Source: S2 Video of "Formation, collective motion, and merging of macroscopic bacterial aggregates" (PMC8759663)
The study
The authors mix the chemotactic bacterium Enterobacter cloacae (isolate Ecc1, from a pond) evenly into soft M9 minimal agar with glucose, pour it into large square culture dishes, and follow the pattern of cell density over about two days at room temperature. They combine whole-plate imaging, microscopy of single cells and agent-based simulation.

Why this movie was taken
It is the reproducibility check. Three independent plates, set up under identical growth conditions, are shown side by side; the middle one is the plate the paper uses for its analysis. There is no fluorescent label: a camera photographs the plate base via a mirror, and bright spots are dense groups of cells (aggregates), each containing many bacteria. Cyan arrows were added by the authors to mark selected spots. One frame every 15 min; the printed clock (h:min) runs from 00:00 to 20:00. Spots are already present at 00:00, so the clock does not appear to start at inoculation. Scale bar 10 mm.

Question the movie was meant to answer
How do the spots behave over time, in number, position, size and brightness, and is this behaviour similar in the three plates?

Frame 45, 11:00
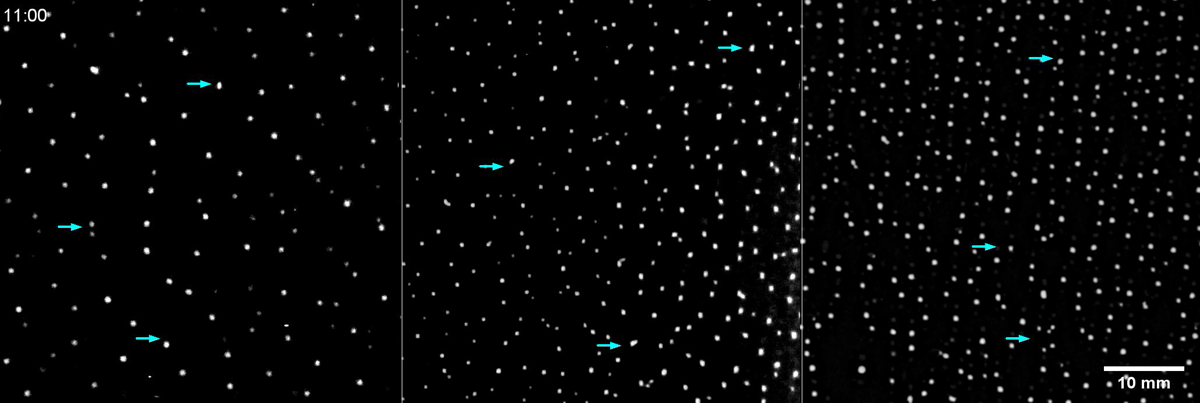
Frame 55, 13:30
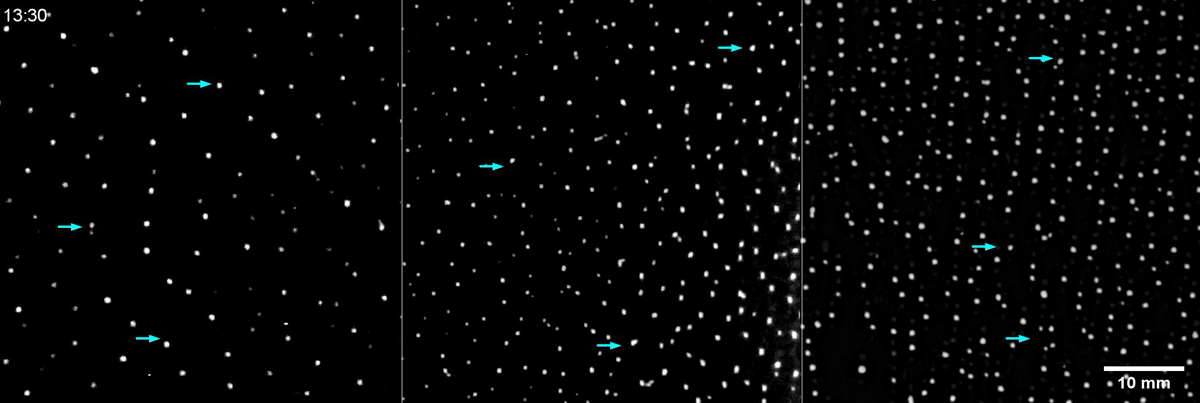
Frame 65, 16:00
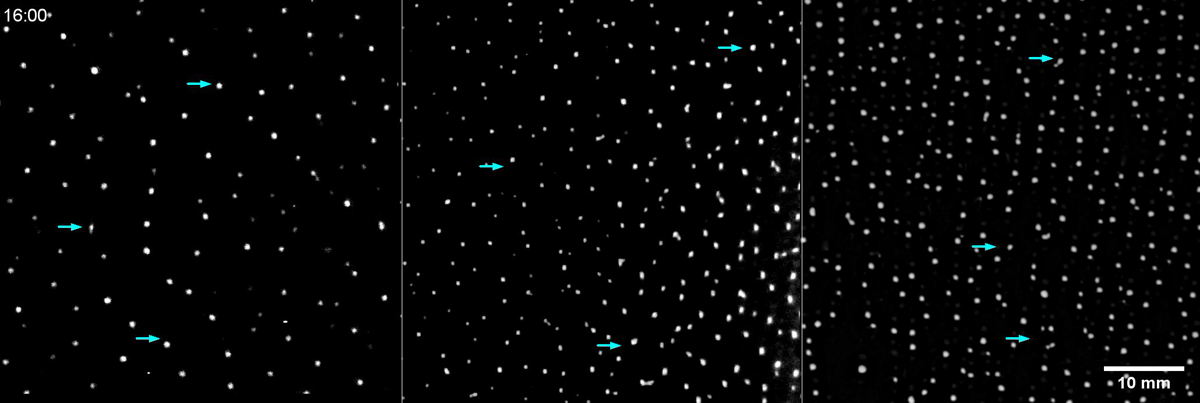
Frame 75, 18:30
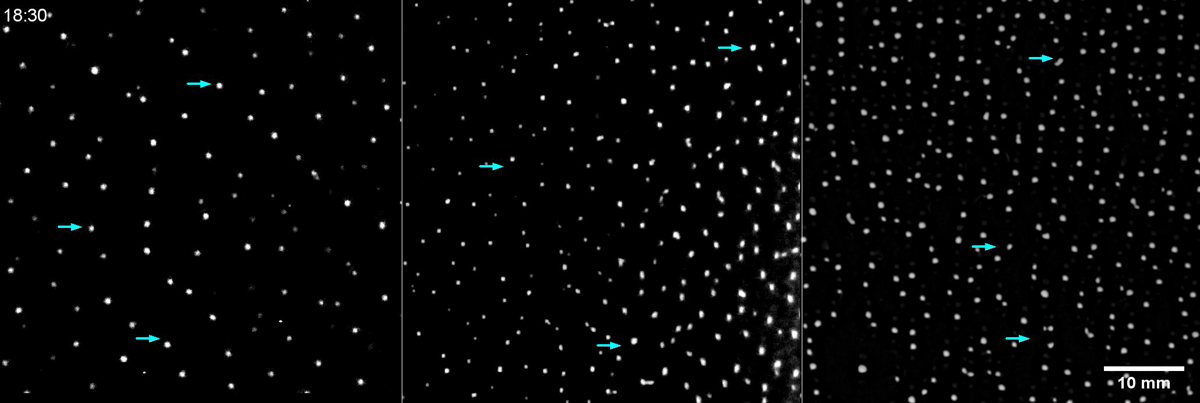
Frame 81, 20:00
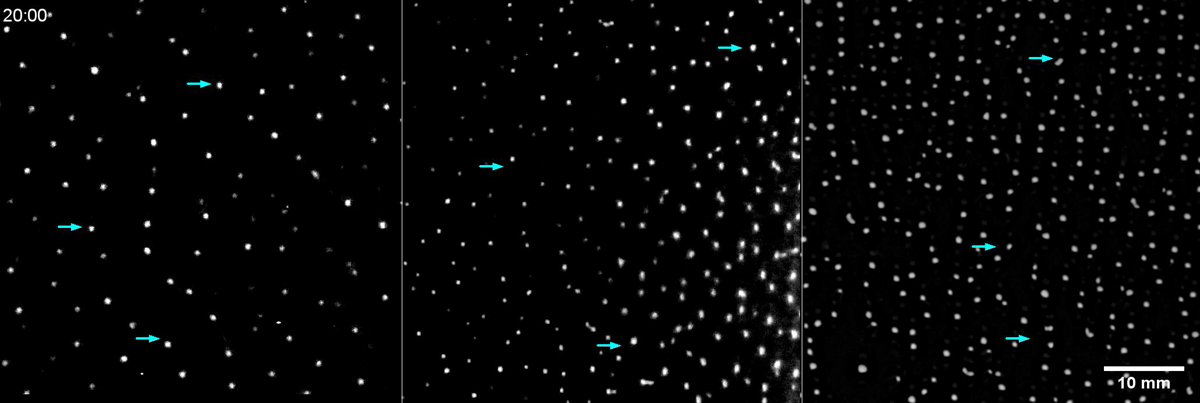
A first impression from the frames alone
A fused body stays a smooth crescent for hours while a similar fused pair close by becomes nearly round. Two large aggregates link by about 15:15-16:00. The link then thickens into a curved rod of nearly even brightness, and it keeps its curve to 20:00. A few millimetres away, a pair that joined by 13:30 goes from a streak to an oval to nearly round by 18:30. If cells only gathered round one shared attractant peak, the crescent should also contract, so a filament without clear ends or a dominant centre may be long-lived. This is inference: possible causes are cells that have stopped swimming, receptors saturated inside a dense body, pull from flanking neighbours, or simply a longer starting gap. Local agar age and nutrients should be nearly the same for both bodies, which makes the contrast informative.

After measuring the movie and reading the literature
Curved fused spot is rounding, only slowly
A bent body made by two merging bacterial spots is not holding its shape: it shortens steadily, within the range of other bodies on its plate at the same clock time, but it began longest and joined late, and the movie stops before it is round.

When two dense spots of swimming Enterobacter meet in soft agar they join, and the joined body usually becomes round over hours. The first reader saw one joined body keep a smooth bend while a nearby pair became almost round, and proposed a long-lived filament.

What could not be tested comes first. The movie ends 4.5 h after this body formed, so its final shape is unknown, and no label shows whether cells move along it.

The bent body is real: two equal spots about 1 mm apart link near 15:15, the neck fills while total light stays nearly constant, and a bend remains at 20:00. But it shortens in all 10 sampled frames, from 2.03 to 1.54 mm, and its axis ratio falls from 3.4 to 2.3. Two shallow maxima remain. The neighbour joined earlier than stated, about 11:45, from a shorter, unequal pair, and later becomes slightly oval again.

Is the body unusual? Evidence is mixed. On its own plate it is the most elongated of 20 bodies at 4.5 h. A fit on starting length and joining time predicts it well at 2 h (3.04 against 2.99, n=26) but not at 4.5 h (1.67 against 2.38, n=20), and its hourly shortening is below a fitted expectation in 4 of 4 windows, by about half the scatter. That speaks against simple scaling. However, it is the longest body there, so the fit extrapolates. Compared with other still-elongated bodies at the same clock time, its shortening is within their range; in the last two hours 3 of 5 shortened less. Bodies of matching length on the other plates behave alike: the left-plate one had ratio 2.36 at 4.5 h and ended at 1.09, and two middle-plate ones had 2.60 and 2.70. In S6 all 15 bodies with 6 h of follow-up rounded, though all 16 bodies there were rounder than ours at 4 h.

I conclude that unfinished rounding of a long, late pair is most likely, about 80%. The mechanism is inferred: cells in a spot stop swimming, later leave, and others join at the edge. Slowing with plate age may contribute but is seen on one plate only.

The paper states that mergers end radially symmetric, but I found no shape measurement after contact. Gonococcal microcolonies also merge and tend to a near-sphere. What remains open is a middle-plate body of three or more spots whose ratio stays near 2.7 for about seven hours.

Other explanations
1. Stable filament with no dominant centre (first reader): this body shortens throughout and keeps two maxima. About 7%. The needed test (bleaching or sparse labelling) cannot be run here.
2. Longer start and later joining (also first reader's list): the supported account; at +4.5 h it rests on cross-plate length matches, not the right-plate fit.
3. Ageing slows rounding: right plate, partial r of axis ratio at +2 h with joining time given length 0.79, n=26; but 0.53, p 0.18, n=8 at threshold 110; middle plate r 0.24, p 0.32, n=19; no obvious trend in S6. Seen on 1 plate.
4. Cells lastingly immotile or saturated receptors: not testable in this movie; the paper reports immotility as transient.
5. Pull from flanking spots: not measured. Possible minor contributor to the slow pace or bend.
6. Imaging: no pixel of the bent body is saturated; vertical ghosts are much dimmer. Late common elongation of right-plate spots near 59-66 degrees (vector strength 0.10-0.12) lies along its axis (57-60 degrees) and may add slightly; too weak to give 2.3. Frames are contrast-enhanced. 'Two unresolved peaks' is partly true.

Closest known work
PMC8759663 (opened; source, nearest): same mergers and the statement that they end radially symmetric. What is left: shape kinetics after contact and their link to start length.
PMC4565587 (opened by word search; gonococci): two large microcolonies merge and finally tend to an almost spherical shape; merging depends on distance and size. Differs: pili-pulled surface colonies.
PMC6098138 (opened by word search; E. cloacae patterns): pattern statistics; returned passages give no merging or rounding.
PMC12636018 (abstract only): merged particle-filled drops that do not recover a sphere, a physical analogue of the first reader's idea.
PMC4607978 (abstract only): coalescence rates of tumour-cell clusters with a chemotaxis model.

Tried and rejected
Right plate, +2 h predictors, leave-one-out Q2: joining time 0.36, length 0.60, both 0.83, plus area 0.82. Size of smaller partner: rho 0.21, p 0.30. My first claim that the right-plate fit accounts for this body held only at +2 h and was withdrawn for +3 to +4.5 h. Unusual bend: rank 7 of 37, rough estimate. Age slowing as a general rule: not on the middle plate. Left plate: only 4 bodies. In S6, 3 of 16 bodies ended less round (1.42-1.56) after having rounded; cause not checked. A check failed, a check returned nothing and was rerun as 37. Literature searches on arrested coalescence and Myxococcus gave no closer match.

